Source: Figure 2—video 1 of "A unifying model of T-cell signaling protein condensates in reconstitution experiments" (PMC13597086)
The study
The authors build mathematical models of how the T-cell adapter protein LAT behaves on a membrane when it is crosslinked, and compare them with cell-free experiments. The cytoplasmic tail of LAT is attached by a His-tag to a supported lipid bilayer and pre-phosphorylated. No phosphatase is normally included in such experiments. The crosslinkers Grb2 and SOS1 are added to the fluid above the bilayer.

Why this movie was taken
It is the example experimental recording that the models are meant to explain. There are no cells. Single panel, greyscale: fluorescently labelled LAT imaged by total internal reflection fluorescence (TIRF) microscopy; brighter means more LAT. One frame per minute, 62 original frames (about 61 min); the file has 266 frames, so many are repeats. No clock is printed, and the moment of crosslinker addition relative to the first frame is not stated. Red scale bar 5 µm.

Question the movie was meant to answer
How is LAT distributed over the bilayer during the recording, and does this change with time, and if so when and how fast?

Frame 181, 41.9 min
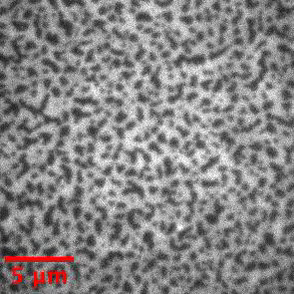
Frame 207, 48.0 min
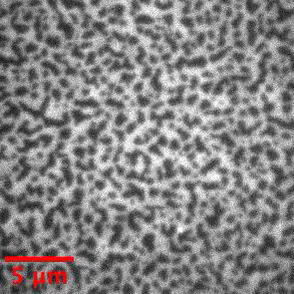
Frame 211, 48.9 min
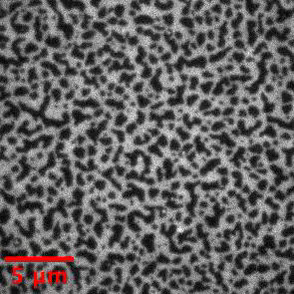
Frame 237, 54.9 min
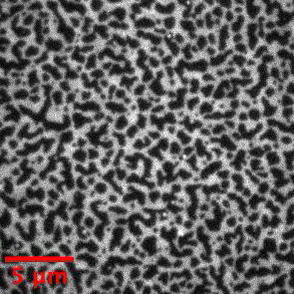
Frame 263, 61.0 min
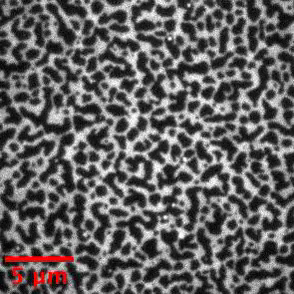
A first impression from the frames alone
The dense LAT phase keeps compacting: strand density rises as strand area falls, in nearly exact compensation. Measurements in the notes after 48.9 min: strands shrink from about 54% to 47% of the area while their cores brighten by about 16%, gap centres darken little and the mean stays constant. Area times core brightness is therefore almost unchanged (0.54 x 1.00 versus 0.47 x 1.16). LAT already in the strands is being packed tighter; little new LAT is being taken from the gaps. Established: two phases near coexistence should keep roughly fixed densities while domains merely rearrange. Inference: Grb2-SOS1 bonds are still maturing, so the network contracts like a gel expelling its dilute phase (syneresis). The late stage would then be mechanical compaction rather than ordinary extraction or coarsening. It also implies only about twofold enrichment over the starting uniform layer if the gaps are nearly empty.

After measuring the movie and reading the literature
LAT network keeps thinning and brightening, unfinished
In the last 12 minutes of this one recording the bright LAT network loses area while its interior brightens by about a fifth, in all 30 subregions measured, and neither change had stopped at the end; why it happens was not tested, and a related protein layer is already known to grow denser in the same way.

What cannot be tested comes first: this is one compressed recording, without bond counts, exchange or stress measurements, or a density standard. What happens can be measured; why cannot.

When LAT on a membrane is crosslinked by Grb2 and SOS1 it separates into a bright network around dim gaps. The source paper describes this movie as reaching a near-stationary pattern. The first reader saw the strands still shrinking and brightening after the focus-like jump at frame 211.

That is real in this field. In 30 of 30 subregions strand area falls and strand cores brighten. Across the field the same interior pixels brighten by 21%, equally at all depths of 3 px or more. Area falls by 7-8 points with brightness-adapted thresholds, but by only about 4 at a fixed level. LAT held in the strands stays constant within 2% overall, and within 5% in 24 of 30 subregions. Neither trend had stopped at the end, though both had slowed.

Sharper focus does not explain it: edge sharpness is unchanged, while deliberate blur is detected and leaves area alone. Simple contrast stretching and a gamma change do not fit the gaps or the area. One measurement remains awkward: strand noise falls slightly while brightness rises. That is not what stretching would do, but neither is it plain photon noise; video compression may be responsible. Raw data are needed.

The interpretation is only partly supported. With constant total LAT and dim gaps, area must fall when density rises, so compensation shows conservation, not compaction. Subregions that brighten more do not lose more area (r = -0.12). Gap centres give up only 3-5 units, so 'little from the gaps' is broadly right. There is no field-wide contraction: strain is at most 0.0004, by a method that recovers imposed contractions of 0.2% and more. Local contraction in a pinned network is not excluded. Gaps merge, from 177 to 109, or 176 to 135 at a fixed level. The same trends ran before the jump, so this is not a separate late stage.

My reading, about 60%, is unfinished phase separation whose dense phase gains density as bonds accumulate. The source model's simulated LAT-rich phase also becomes denser late while its pattern stays put. Figure 2b, which may plot the density distribution, could not be opened. Nearest in experiment, EGFR:Grb2 condensates matured from 950 to about 3,760 molecules/µm² over 10 min.

What is left as new is modest: in one LAT recording, 'near-stationary' holds for position but not for density, area or connectivity.

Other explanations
1. Gel-like local contraction (syneresis), as first proposed: about 20% as a contributing cause. For: strands thin around fixed landmarks; gaps merge; strand total is kept. Against field-wide contraction: 48 patches give linear strain of at most 0.0004, and imposed contractions of 0.2-2% were recovered within about 0.0015. Limits: a network continuous beyond the field, or pinned, could compact locally with zero net strain; diffusive flux gives the same area and brightness. Not distinguished.

2. Display rescaling or codec effect on brightness: about 8%. Against: a gain-plus-offset stretch that kept the mean would darken gaps by about 20 units; they fell 3-4 (inference). Gamma 1.35 on the first frame leaves area 0.534, gaps 19 and core noise 210, none matching. Unfavourable to me: within-frame strand noise falls (variance 118 to 99) while brightness rises, and its slope against brightness falls about 30%; frame-difference noise shows no clear trend (slope 0.97-1.18). Compression may explain this but was not controlled. Falling noise argues against a stretch, but also means noise does not certify fixed scaling.

3. Further sharpening of focus: under 5%. Normalised edge gradient 0.174 to 0.178; 1 px blur, the positive control, lowers it to 0.158 and leaves area unchanged.

4. New LAT arriving: minor; mean +1.6-1.8%.

5. Dye brightening in the dense phase: about 5%, untested. It could inflate the core gain, but cannot by itself reduce area at a fixed brightness level.

6. Ripening by closure of small gaps: not supported, 1 of 172 closed.

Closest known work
NEAREST, PMC9181613 (EGFR tail:Grb2 on bilayers; opened in passages): condensed phase of 950 molecules/µm² within 2 min that 'continued to mature over 10 min' to about 3,760 molecules/µm², with a sparse phase of very low density. Same: a phosphotyrosine tail on a bilayer condensed through Grb2, imaged by TIRF, dense phase gaining density after the pattern appears. Different: EGFR, no SOS in that case, calibrated, larger rise. Left as new: for LAT, in one recording, the late area loss, near-constant strand total and gap merging measured together; the passages read there do not give these.

PMC13597086 (source; opened): late densification in the simulation; experiment called near stationary.
PMC12636440 (its preprint; opened): same statements.
PMC4238058 (nephrin/Nck/N-WASP; opened in passages): clusters up to fourfold denser, coalescence, sol-gel view; no area-density compensation in the passages read.
PMC1853075 (opened): viscoelastic phase separation proposed for the nucleus, a slow component forming a sponge-like network; hypothesis only.
PMC6432248, PMC9299832 (abstracts only): syneresis in bulk gels.
Sun et al. 2022 and Huang et al. 2016 were not found in the open collection, so the original data papers were not checked.

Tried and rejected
An unregistered fixed-pixel budget was discarded because of drift and redone.
My earlier statement that noise shows no trend was too favourable: within-frame noise falls and is now counted as unresolved.
My earlier single figures for area loss and gap merging depend on threshold; fixed-level values are smaller.
The strain test first lacked a positive control; imposed contraction is now recovered.
A local link between core gain and area loss was sought and not found (r = -0.12, 30 tiles).
Absolute comparison across the jump was rejected because mean, blur and background all change there. The dark level could not be fixed from noise.
Searches found no membrane-condensate syneresis precedent.

